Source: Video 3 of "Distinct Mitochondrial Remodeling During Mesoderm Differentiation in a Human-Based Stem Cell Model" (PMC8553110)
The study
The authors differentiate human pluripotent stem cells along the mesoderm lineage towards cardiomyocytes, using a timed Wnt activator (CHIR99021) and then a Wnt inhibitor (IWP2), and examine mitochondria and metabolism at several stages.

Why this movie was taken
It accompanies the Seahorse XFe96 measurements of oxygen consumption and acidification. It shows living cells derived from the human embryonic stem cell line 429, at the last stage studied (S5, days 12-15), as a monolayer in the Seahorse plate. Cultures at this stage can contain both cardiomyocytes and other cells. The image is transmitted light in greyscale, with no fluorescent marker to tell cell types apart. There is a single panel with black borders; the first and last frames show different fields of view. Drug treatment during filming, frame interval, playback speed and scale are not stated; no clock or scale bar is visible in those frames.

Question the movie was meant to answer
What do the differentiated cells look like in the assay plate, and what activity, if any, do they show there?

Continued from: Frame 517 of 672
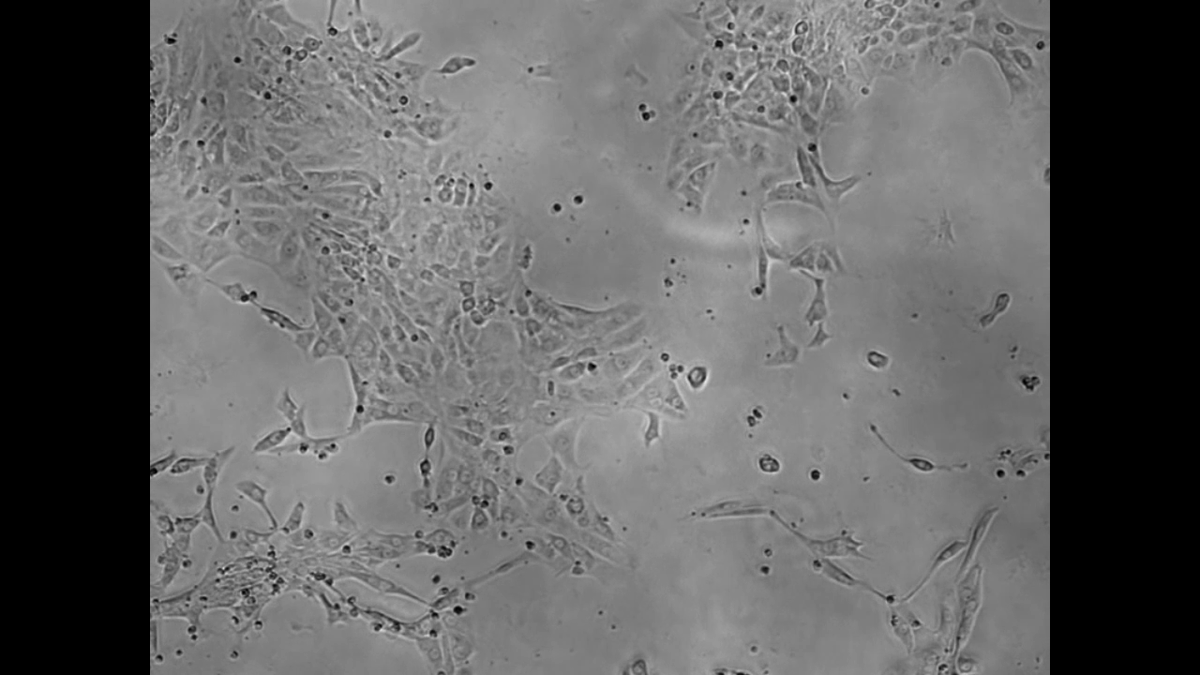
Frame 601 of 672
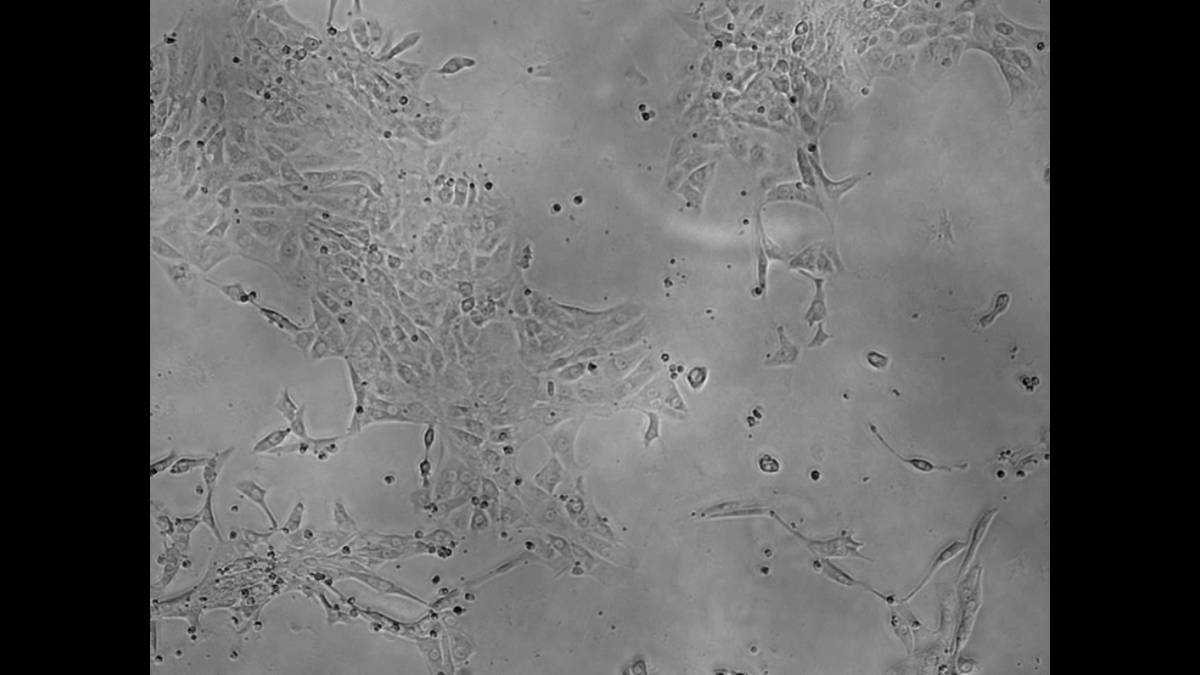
The sheet relaxes, rests, and then completes another full beat in the same cells, so its beating is rhythmic. The oblique band and its neighbours draw out over the first 15 or so frames. They compact again about 42 frames after the previous peak and recover over the next 15. The lower network again leads slightly, and it has begun to shorten once more as the interval ends. A repeated leading site and a regular interval fit a local pacemaker exciting coupled cardiomyocytes.

The compact patch also beats, but now reaches its peak about four frames after the sheet, whereas the two had been in step. The delay could be slower conduction through poorly coupled cells, but the patch had led the sheet earlier in the movie, so two pacemakers at slightly different rates explain it better.

The detached spindle strand contracts twice, once before the sheet's beat and once after it, at roughly 36-frame spacing. It is therefore faster than the sheet and drifts in and out of phase with it. Isolated debris shows no such motion. At least two rhythms, and perhaps three, coexist in this small area.

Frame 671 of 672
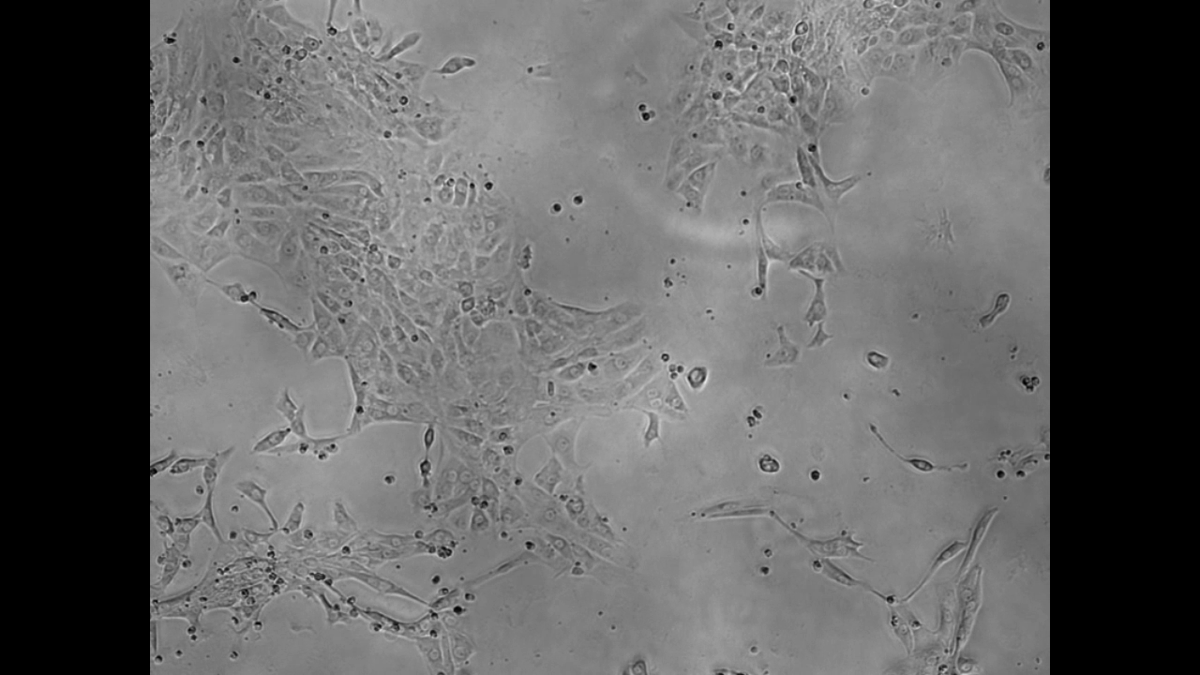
The sheet beats twice more, about 40 frames apart, with the same cells moving in nearly the same pattern each time. It shortens within a few frames and relaxes over roughly ten. The network below again starts with or just ahead of it, supporting a stable site of origin on that side. The strand at the concave edge is tugged slightly each time, so the margin is not completely isolated from the contraction.

The compact patch follows both beats, but its delay grows from a few frames at the first to about eight at the second. A fixed conduction path should give a steadier delay, so the patch probably has its own slightly slower pacemaker, though progressively slower coupling cannot be excluded. The detached spindle strand also beats twice, once just after the sheet and once just before it, so it keeps a separate, faster rhythm.

Overall, the movie shows a patchy, adherent culture containing several independently timed beating islands. Its respiration probably includes contractile and calcium-pumping ATP demand as well as basal demand and proton leak, pooled across beating and still cells. Cardiomyocyte function is therefore supported by behaviour, while purity is not measured.

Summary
These cells, taken through mesoderm towards cardiac fate, live as an adherent patchwork in the assay well, and several of its islands beat spontaneously. Packed sheets and clusters are separated by bare substrate, short chains and scattered spindle-shaped cells.

From frame 1 to about frame 177, the plate was repeatedly moved, revealing a patchy rim, three probable moulded stops and an arc-shaped sheet around a nearly bare centre. The sheet probably relaxed from a beat around frames 99–107 and beat near frames 135–149. With the plate at rest, it beat at about frames 181, 247, 265, 305 and 350, usually a few frames after a compact patch across the bare centre.

At doubled magnification, the sheet was contracted at frame 435 and beat again near frames 475, 517, 559, 605 and 647, about 42 frames apart. Shortening was fast, relaxation slower, and displacement only a few per cent of a cell's length. The compact patch was in step at frames 475 and 517, then fell progressively behind. A detached strand of spindle cells kept its own faster rhythm. No migration or acute injury was seen.

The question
The movie answers this. The cells form an uneven, incomplete monolayer of cohesive sheets, short chains and isolated cells (frames 1, 97, 261 and 473), and they are contractile. The same cells in the sheet shorten and recover repeatedly, in nearly the same pattern, while debris and bare substrate stay still. Different islands move at different times, so this is neither plate movement, focus change nor image flicker. Spontaneous rhythmic contraction is strong functional evidence for cardiomyocytes in the assay plate.

What it cannot give is their proportion, because passive neighbours are pulled along and there is no marker. The frame rate is unknown. If the movie ran at 25–30 frames per second in real time, the sheet would beat about every 1.4–1.7 s, but uneven timing, including an abrupt jump near frame 252, makes exact rates unsafe. Respiration is not visible. Beating should add contractile and calcium-pumping ATP demand to what Seahorse measures, alongside basal demand and proton leak.

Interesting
1. At least two pacemakers coexist. The detached strand beats near frames 441, 475, 507, 543, 579, 613 and 640, roughly every 27–36 frames, against about 42 for the sheet. My confidence is high that the timing differs and moderate that the cause is missing coupling. Isolated human embryonic stem cell cardiomyocytes beat at widely differing intervals (PMC8178324). Calcium imaging across both islands at a known frame rate, with connexin 43 staining, would test it.

2. The compact patch leads the sheet in frames 297–351, matches it at 475 and 517, and lags by about eight frames near 647. Two pacemakers at slightly different rates explain this better than one fixed conduction path. My confidence is moderate. Pacing the sheet alone, or cutting any thin bridge between the islands, would separate the explanations.

3. Cell density varies greatly, beating is confined to some islands, and many small dark bodies lie over cells and bare substrate (frames 97 and 473). Whether these bodies are debris, apoptotic fragments or rounded cells is uncertain. Wells could therefore differ in both cell number and contractile fraction. Nuclear counts, viability staining, troponin-positive fractions and a beat recording for each well, with and without blebbistatin, would show how much of the Seahorse signal is contractile.

